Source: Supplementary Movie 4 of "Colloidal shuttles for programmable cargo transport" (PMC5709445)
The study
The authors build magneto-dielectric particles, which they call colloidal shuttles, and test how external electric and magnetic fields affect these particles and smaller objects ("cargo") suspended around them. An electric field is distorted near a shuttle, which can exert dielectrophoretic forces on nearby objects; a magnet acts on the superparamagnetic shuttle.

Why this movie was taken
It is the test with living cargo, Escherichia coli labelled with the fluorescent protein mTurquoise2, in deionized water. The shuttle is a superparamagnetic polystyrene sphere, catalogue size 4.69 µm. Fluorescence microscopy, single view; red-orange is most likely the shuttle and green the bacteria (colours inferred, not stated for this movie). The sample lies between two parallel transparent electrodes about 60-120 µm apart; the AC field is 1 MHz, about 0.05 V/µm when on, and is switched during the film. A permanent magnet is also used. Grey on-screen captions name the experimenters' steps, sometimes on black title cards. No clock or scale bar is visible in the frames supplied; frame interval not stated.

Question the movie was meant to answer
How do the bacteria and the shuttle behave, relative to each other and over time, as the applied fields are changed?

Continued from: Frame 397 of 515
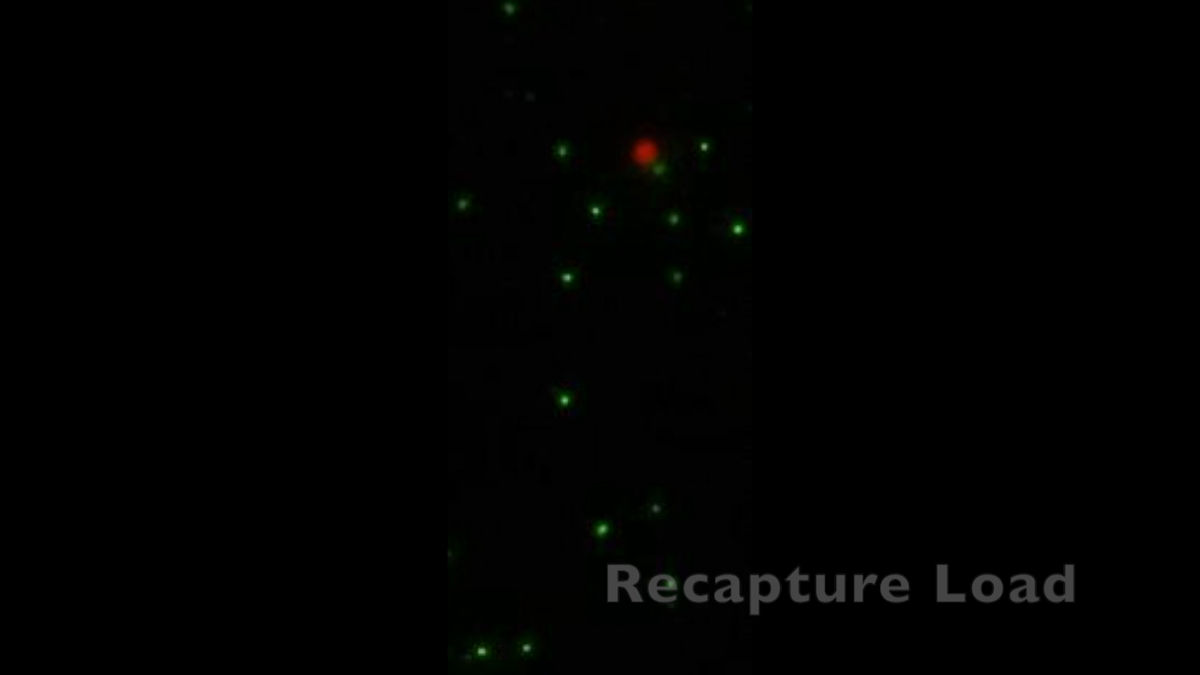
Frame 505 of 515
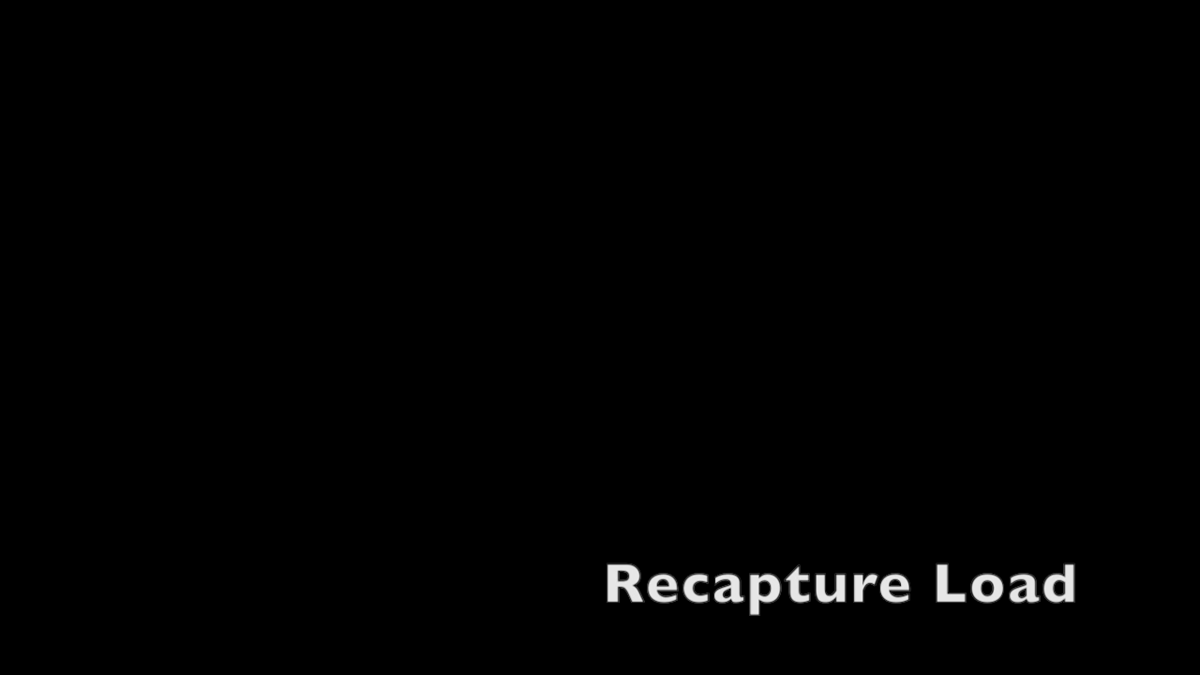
The shuttle has most likely recaptured one bacterium and is carrying it. Before the movie cuts to black, the sphere advances about two and a half of its diameters, and the cell from its rim becomes a bright mTurquoise2 spot over the sphere's face that travels almost the same distance. Free cells move only about a third of a diameter on average and at most a little over one, so chance overlap is unlikely to last through this shared run. No cell is left behind that would account for the spot.

The held cell is not fixed in place: it wanders between the middle of the face and the leading rim, where it sits in the last image. These are the same two places the cargo used in the first loaded run. A cell above or below the sphere sits nearer a pole than the equator, so capture at the pole or off axis now looks more likely than a purely equatorial trap.

The free cells stay compact, consistent with the AC field on. The shuttle comes within about two diameters of two of them without collecting either, as expected for a short-range pull. The rest shows only the caption, so longer holding, a second release and cell viability remain untested.

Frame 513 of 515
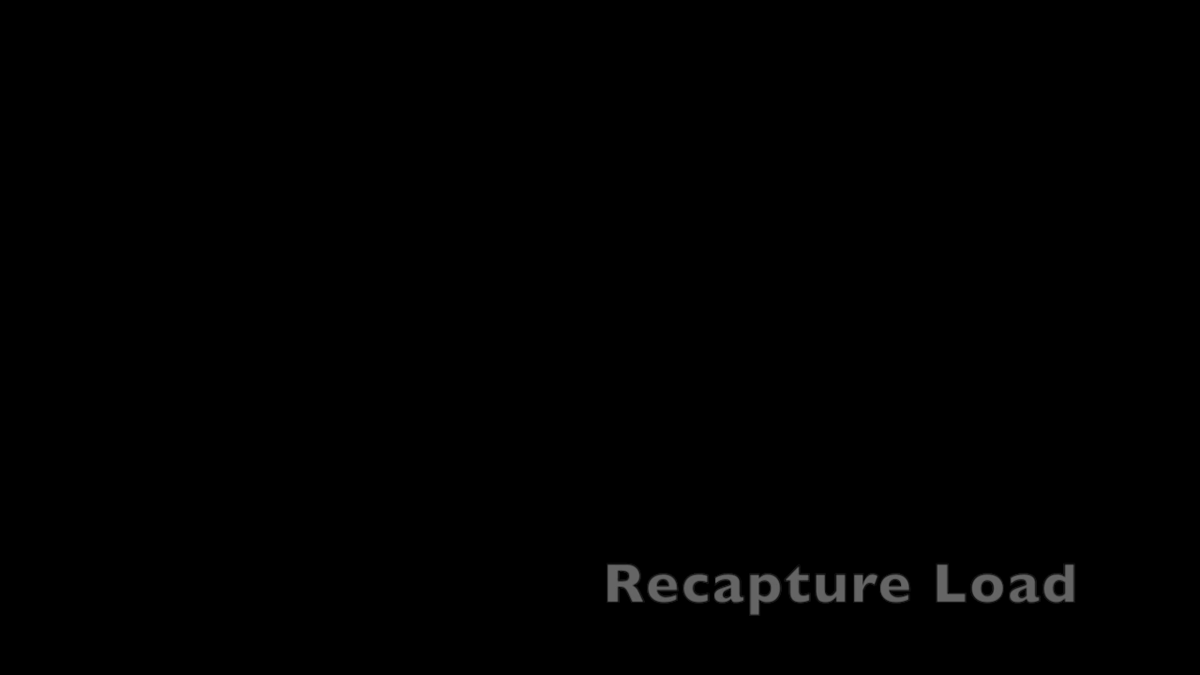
The bacteria and the shuttle are no longer shown, so this interval says nothing new about capture, field state or cell viability. Only the caption remains, fading on black; the missing mTurquoise2 signal is the end of the edited film, not loss of the reporter or of the cells.

The evidence therefore stays where it was. The magnet moved the shuttle both with cells and without them, while cells travelled steadily with it only when their shared end-on posture suggested the AC field was on. They came away once they began tumbling freely, which favours a reversible dielectrophoretic hold over adhesion. Recapture is the weakest step: it rests on one cell's approach and a short shared advance, with no second release to confirm that the field held it. The field state itself was inferred from captions and cell orientation throughout, and no growth or division was seen to show that the cells survived.

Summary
The system couples a synthetic carrier to living cargo. A magnet pulls the superparamagnetic shuttle. The AC field probably polarizes E. coli, so that nearby cells are drawn to the sphere and their long axes turn along the field. From frames 7 to 75 the shuttle carries at least two cells, one at its leading rim and one over its face, about eight of its diameters, while free mTurquoise2-filled cells stay mostly end-on and wander little. Around frames 101–109, cells begin tumbling as rods, most likely because the field is off, and the cargo spreads off the sphere. By frame 187 the last visible cargo cell is separating. From frames 203 to 267 the magnet takes the shuttle away without the nearby cells, and it returns apparently empty by frame 361. Just before frame 387 almost all resolved cells become points within one short step, probably as the field returns. One bacterium reaches the rim by frame 395, moves over the sphere's face and travels about two and a half diameters with it before the film cuts to black, before frame 505. Each recorded image fills four or five frames of the file and the true interval is unknown, so no real speeds follow.

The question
The movie answers it largely, though not the mechanism. Bacteria travel with the shuttle while the field is probably on (frames 7–75), separate once they tumble (101–187), and stay behind when the magnet moves the shuttle alone (203–267). That sequence clearly supports independent magnetic drive and reversible holding, and argues against permanent adhesion. Recapture (frames 387–505) rests on one cell: it approaches, apparently against the shuttle's advance, then shares the sphere's movement much farther than free cells wander, but without a second release. Field state is inferred from captions and cell orientation. With one shuttle, few cells and no frequency or voltage series, the movie does not measure trap strength or prove the dielectrophoretic mechanism.

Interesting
First, nearly all resolved cells switch between rods and points together (frames 101–109 and just before 387). Confidence in the shared turn is high, less so in its electrical cause. The posture reports that a field is acting, but theory lets the same axis align whether a cell polarizes more or less than its medium (PMC6001685), so it does not show the sign of the polarization or an intact membrane. Log the field, vary frequency, and compare intact with permeabilized cells.

Second, free cells show no swimming with the field probably off (frames 109–382): their mean squared displacement grows in proportion to elapsed frames over short and intermediate lags, and successive steps are uncorrelated, as for Brownian particles. They may be non-motile, energy-starved in deionized water, or damaged; confidence is high for absent swimming at this sampling and low for any cause. Compare the strain in motility buffer, then track motility, membrane potential and regrowth before and after exposure.

Third, cargo lies over the shuttle's face as well as at its rim, both in the first run (frames 7–75) and after recapture (before frame 505). The authors describe most bacteria as gathering at the sphere's top pole and link this to rod shape and alignment, whereas in their companion film spherical silica cargo rings the sphere's side. Simple theory would send strongly polarized cells to the equator of a weakly polarizable sphere, so either the sign of the contrast or the effect of rod shape needs explaining. Confidence is high that a cell lies over the face, and low for why; one view cannot tell top from bottom. Three-dimensional imaging of rods and spheres of the same material, at different frequencies, would test this.

